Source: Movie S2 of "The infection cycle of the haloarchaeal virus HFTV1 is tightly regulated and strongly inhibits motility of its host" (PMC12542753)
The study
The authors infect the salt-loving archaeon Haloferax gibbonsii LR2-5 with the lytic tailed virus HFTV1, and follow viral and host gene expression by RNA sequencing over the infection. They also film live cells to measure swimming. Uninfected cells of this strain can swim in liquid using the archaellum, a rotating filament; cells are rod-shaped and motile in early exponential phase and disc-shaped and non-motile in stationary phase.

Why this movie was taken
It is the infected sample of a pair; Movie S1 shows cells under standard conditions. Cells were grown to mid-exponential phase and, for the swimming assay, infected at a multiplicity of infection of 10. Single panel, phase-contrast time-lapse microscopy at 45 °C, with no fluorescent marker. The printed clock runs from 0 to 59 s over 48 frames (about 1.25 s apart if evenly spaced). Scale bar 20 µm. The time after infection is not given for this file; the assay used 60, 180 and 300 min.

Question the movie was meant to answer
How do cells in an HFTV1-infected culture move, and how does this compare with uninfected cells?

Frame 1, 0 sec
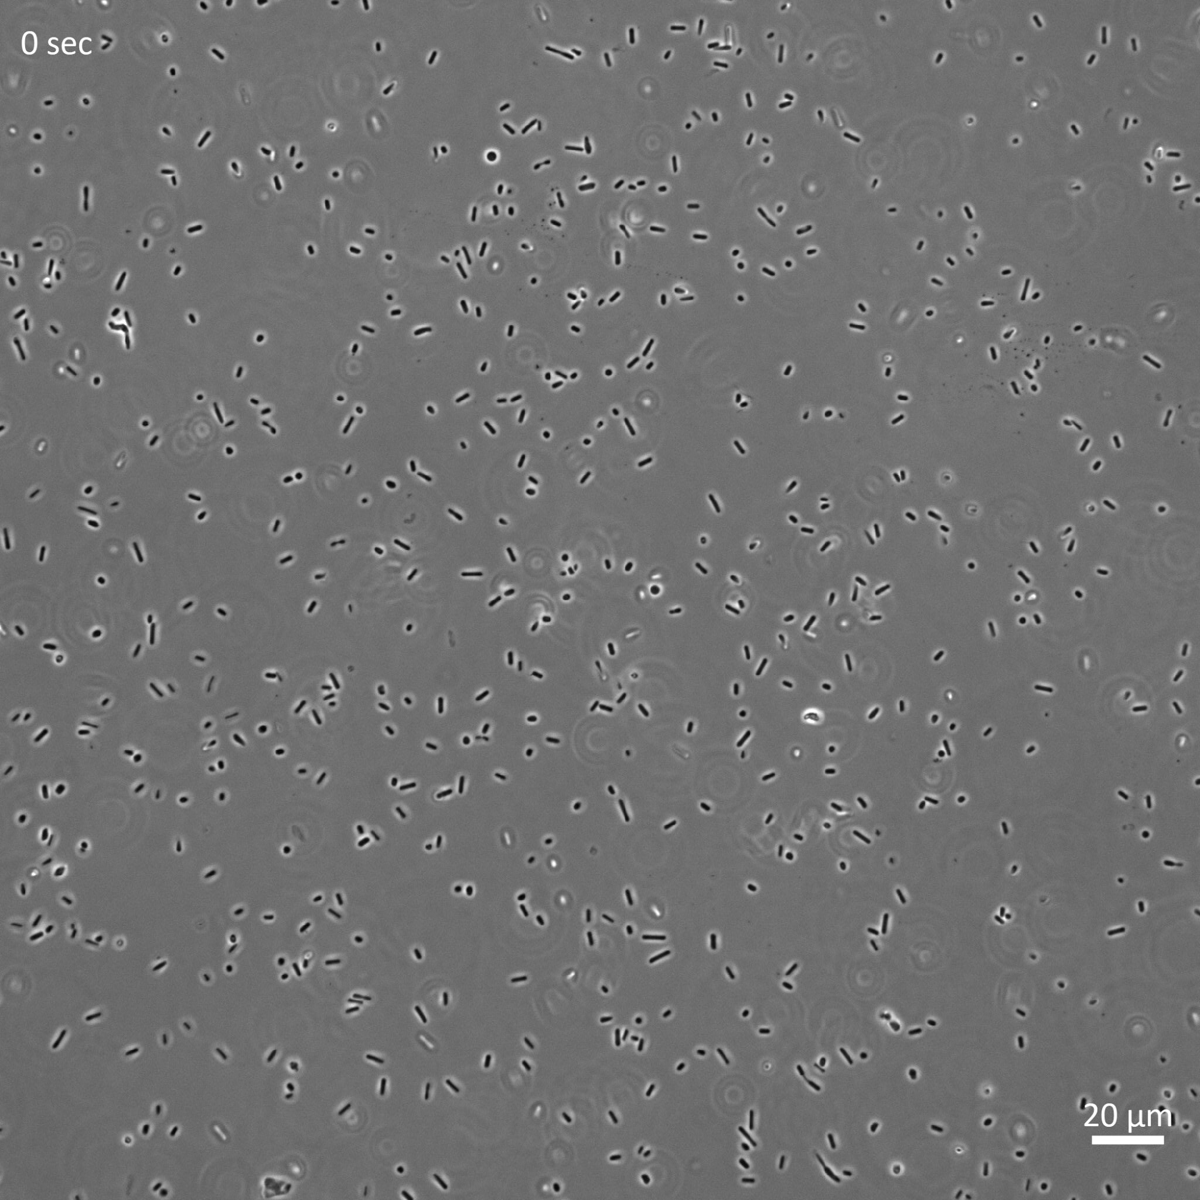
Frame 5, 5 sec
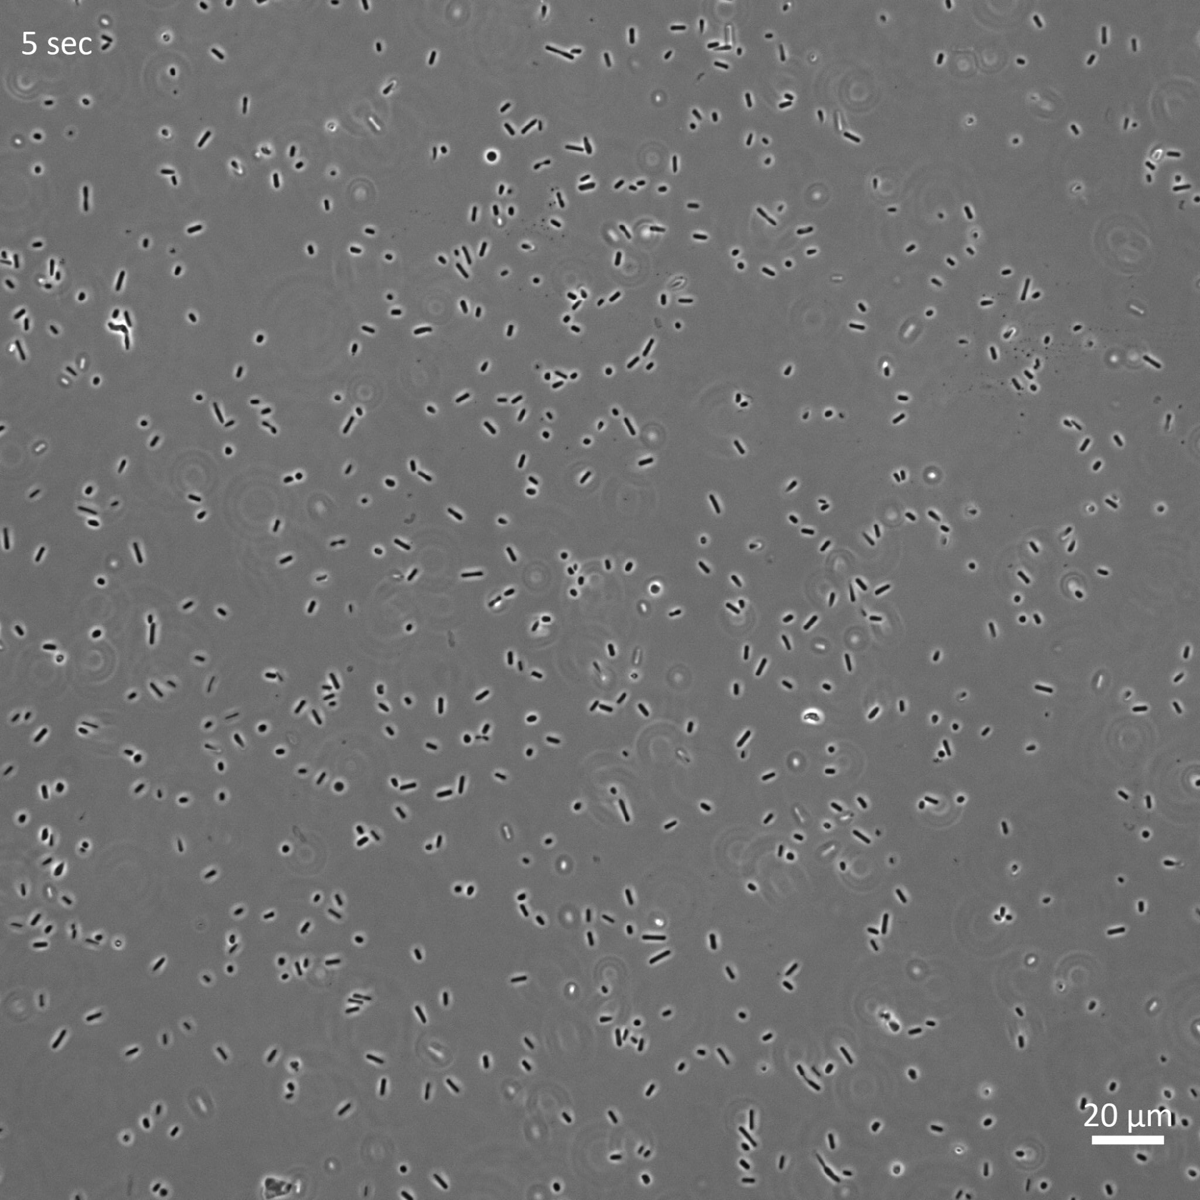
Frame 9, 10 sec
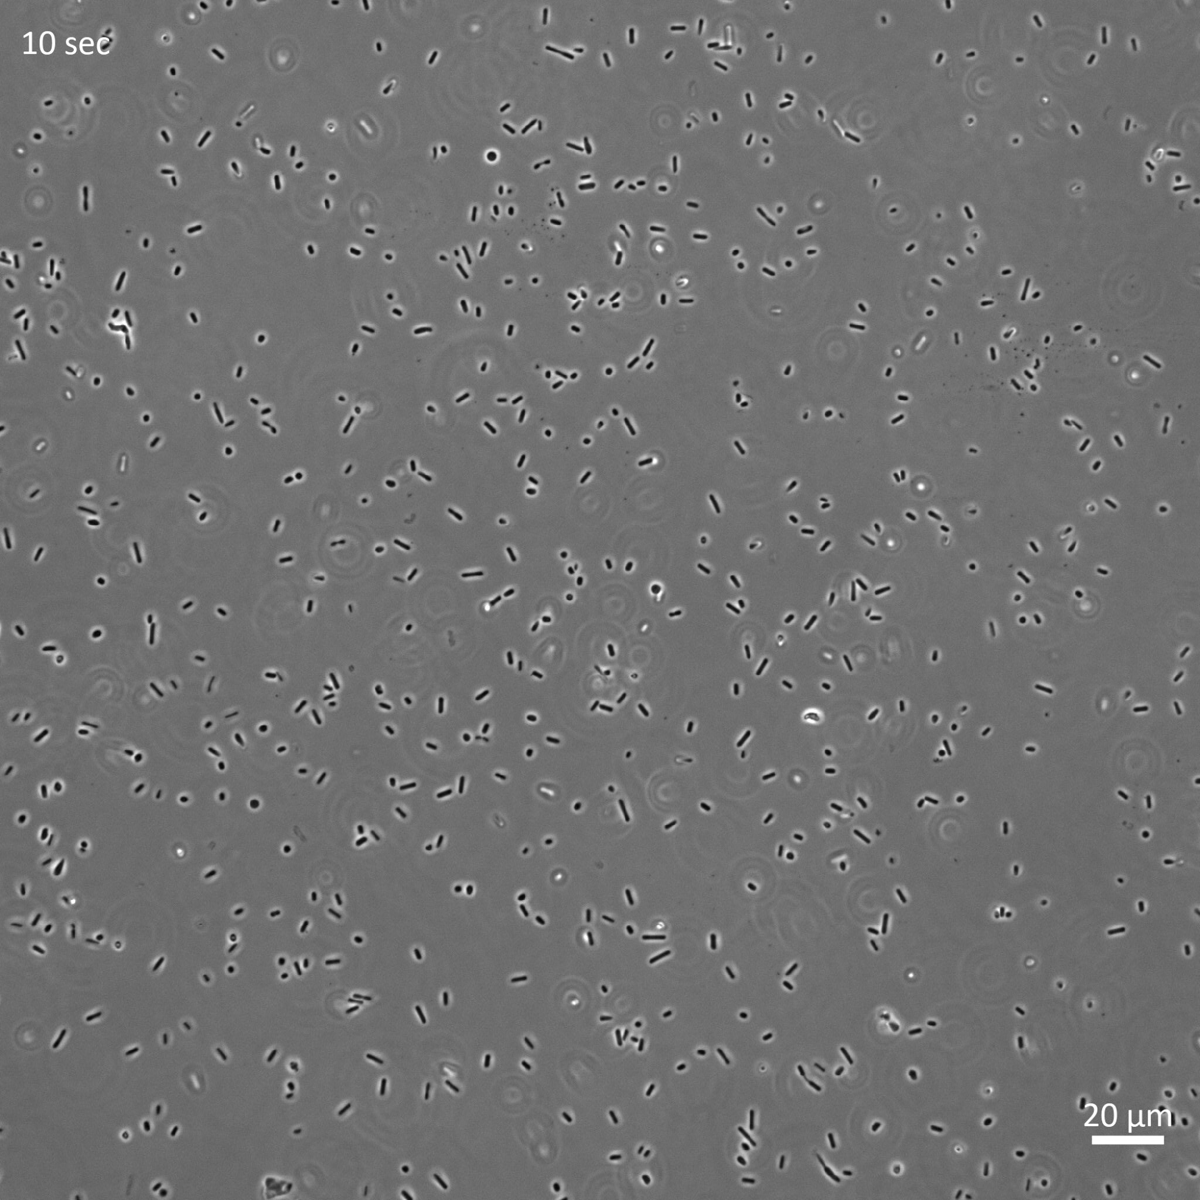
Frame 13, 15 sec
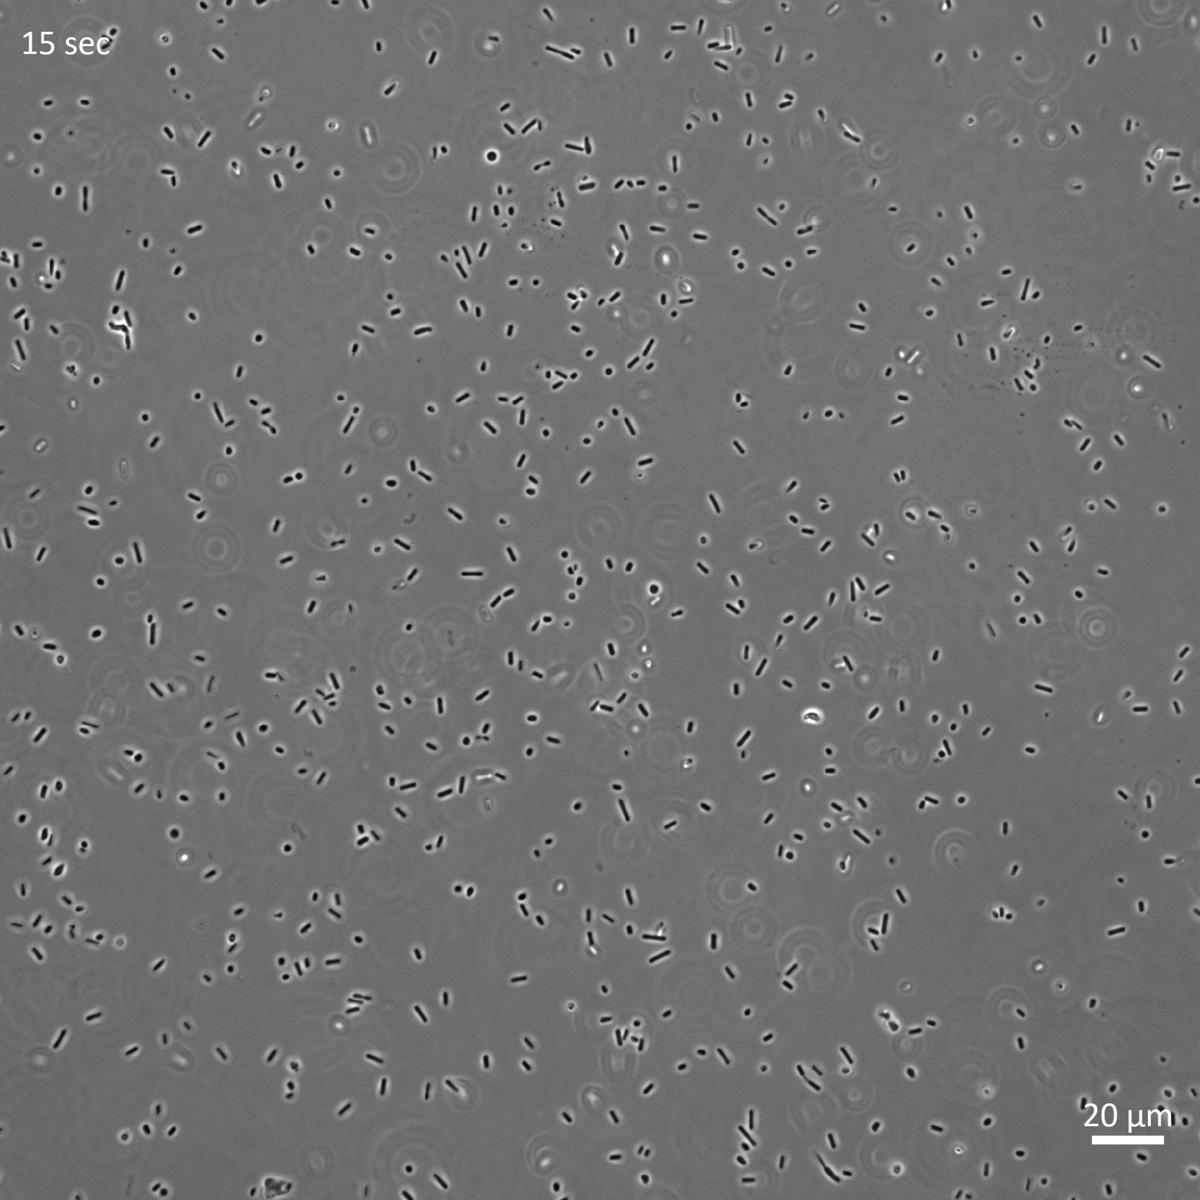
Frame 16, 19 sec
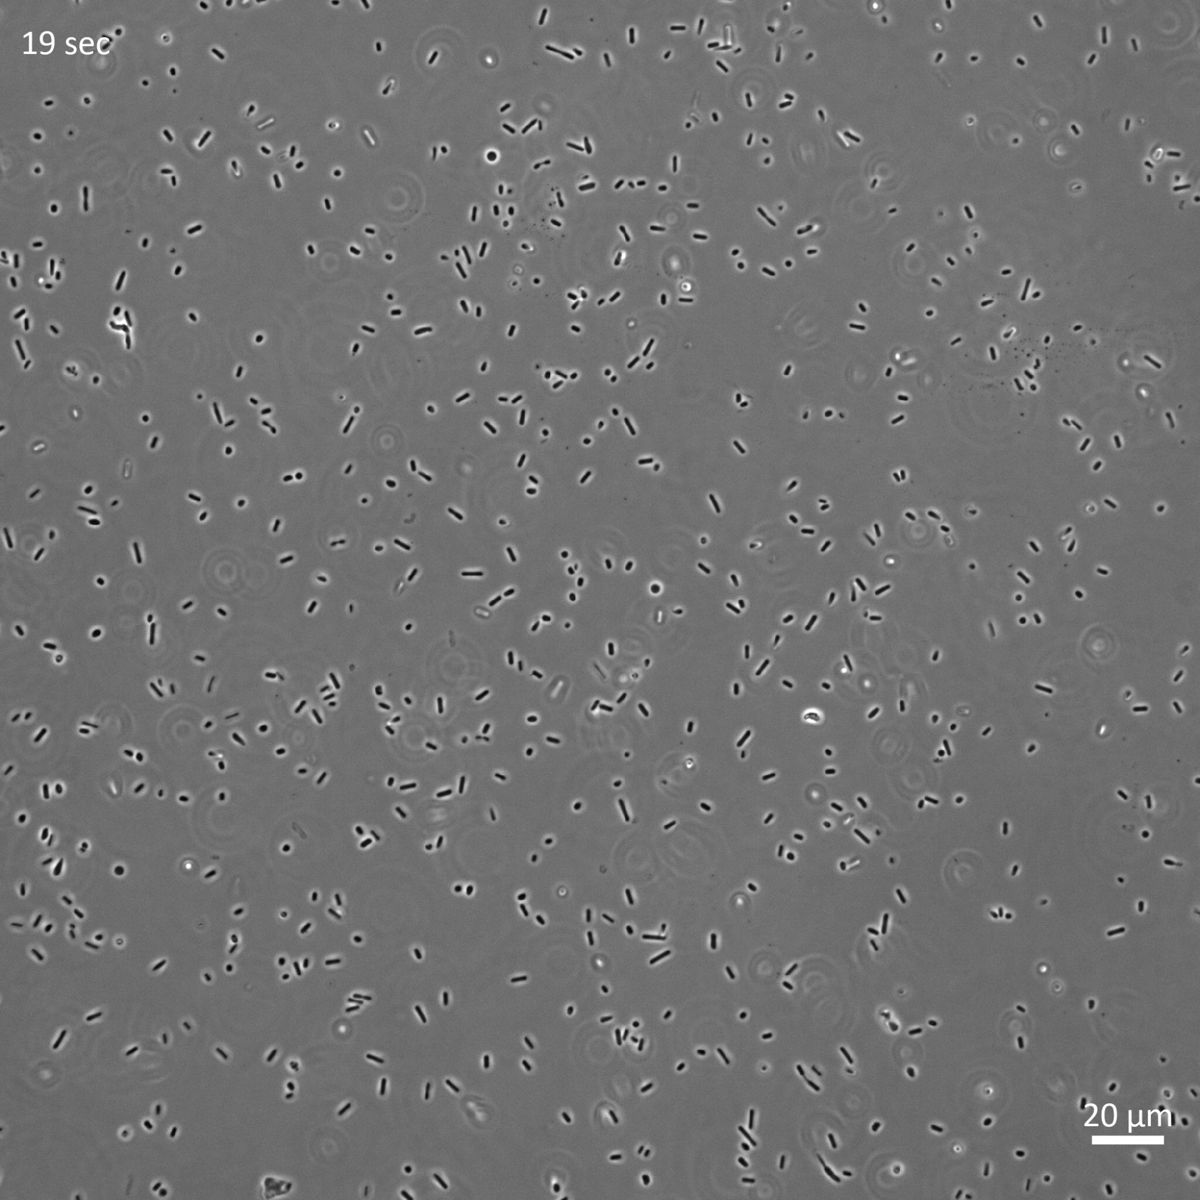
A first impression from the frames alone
The infected culture may have gained adhesion as well as lost swimming. Seen: most in-focus rods and compact cells keep their place for the whole minute, while suspended neighbours drift at about 1 µm/s. The notes' frame-to-frame counts give 95% in place here against about 10% in Movie S1. Known: a cell with a stopped archaellum that is not attached should still drift and rotate by Brownian motion. Inference: motor failure alone would give drifting, jiggling cells, so something also holds most of these cells. Infection might promote attachment through pili, glycan or S-layer changes, or sticky debris. Alternatively, cells that stop swimming may settle and then stick by default. Differences in glass, culture or waiting time could produce the same contrast.

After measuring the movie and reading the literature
Virus-infected salt cells are held at the dish surface
In one film taken five hours after virus infection, about nine in ten in-focus salt-loving archaea are held in place at the dish surface, against a few in a hundred in the one uninfected film, but nothing here tests whether the virus made the cells stickier or whether cells that stop swimming simply get caught.

When a swimming archaeon is infected by its virus, does it stop, or does it stop and stick? The test that would separate these, a non-swimming uninfected strain at equal time in the dish, is not in the files. What follows compares one infected field, 5 h after infection, with one uninfected field.

The first reader's observation holds. Of about 595 in-focus infected cells per frame, 95% are within 1 um of the same place one frame later and 85% after the minute; uninfected values are 14% and 1%. By a stricter rule, 6266 of 7148 and 5942 of 6580 infected detections belong to anchored tracks, against 111 of 5268 and 51 of 4818 uninfected. Image drift is negligible. The control loses focus for part of the film, but its sharp segments give the same answer; some bright static patches there could hide a few stuck cells.

The still cells are held, not merely idle. Median squared displacement goes only from 0.019 to 0.038 um2 between 1.3 and 40 s in 483 full-length tracks, and rods keep their angle to about 4-5 degrees. Free in-focus cells in the same film step 0.68 um per frame. About 5% of 359 rods pivot. Of 22 gains shown in the gallery about 14 are cells that arrive and stick; about 2 of 7 losses are departures. The static count rises from 601 to 613.

That infection increased adhesion is untested. Cells losing propulsion may be caught by adhesion they already had: H. volcanii without archaellins is not impaired in surface biofilm formation, and the source reports stable pilins and reduced pilB4/pilC4. At the net rate seen, the surface could fill in about 25-50 minutes (inference); the dish wait is not given.

Three points keep added adhesion possible. Slow uninfected cells are mostly loose, 10 of 51 and 6 of 70 anchored, though they move more than free infected cells and may still swim. Fig 8 shows a near-zero-speed mode at 60 min, before the 120 min given for archaellum downregulation; early motor failure would fit too. S-layer transcripts rise.

My estimate: default capture 50%, added adhesion 27%, unmatched dishes or waiting times 20%. If attached cells entered the tracking, the low 300 min speed in Fig 8 is partly a measure of attachment (inference). The source treats sessility only as speculation; the search found no earlier report, but it was limited.

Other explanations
1. Infection adds adhesion (the reader's lead reading), about 27%. For: slow uninfected cells mostly loose (weak as stated); S-layer genes up 1.42- and 2.66-fold at 120 min (Fig 7); near-zero-speed mode already at 60 min in Fig 8 while the text dates archaellum operon downregulation from 120 min. Against: pilB4/pilC4 fall; early motor failure would explain the timing equally; loose uninfected cells move more than free infected ones; no adhesion assay.
2. Dish, density, focal depth or waiting time differ, about 20%. For: one field each; wait not stated; accumulation ongoing; no matched time in the Movie S1 legend; uninfected focus drifts. Against: one protocol for dish and objective, similar bulk drift, contrast at three times in Fig 8, dish independence not stated.
3. Settled but unattached passive cells, below 3%. Against: MSD stays near 0.04 um2 and angle fixed for 40 s, while free in-focus neighbours step 0.68 um.
4. Frozen, spliced or compressed video, below 1%. Against: steady non-zero frame differences and moving neighbours in the same frames.

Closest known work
Nearest opened: PMC12542753 (source): same films, lost swimming reported. Left as new: most in-focus infected cells are anchored rather than free, in one film.
PMC7771232 (opened, passages): H. volcanii lacking arlA1/arlA2 is non-motile yet not impaired in surface biofilm formation; pili needed for coverslip adhesion. Same: adhesion without swimming. Differs: no virus, other species, longer assay.
PMC7921747 (opened, passages): same strain; rods swim at 6.5 um/s, plate cells immotile, six pilins. No infection; no attachment count in passages read.
PMC9973310 (opened, passages): HFTV1 binds this host's S-layer; no motility or adhesion test in passages read.
PMC5198076 (opened, passages): H. volcanii mutants; one deletion loses both motility and adhesion. No virus.
PMC7221443 and PMC13324545: listed in searches only, not opened.
None of the titles and openings returned by 10 searches reports infected archaea becoming anchored; this is a limited search.

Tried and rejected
Free settled cells: rejected by MSD plateau and fixed angles. Chance overlap: about 1%; shuffled null zero tracks. Defocus hiding stuck control cells: mostly rejected, since sharp segments agree, but 102-254 bright static patches leave some room. Resistance to flow as proof of adhesion: dropped, since free surface cells barely drift. Raw gains and losses (73 and 59, or 47 and 35 by tolerance): mostly flickering, pivoting or touching cells, so a strict count and gallery were used. Slow uninfected cells as a test of default sticking: weak, they move more than free infected cells. Swimming speed of mobile cells: depends on linking radius, no claim made. One script returned nothing and was rerun.

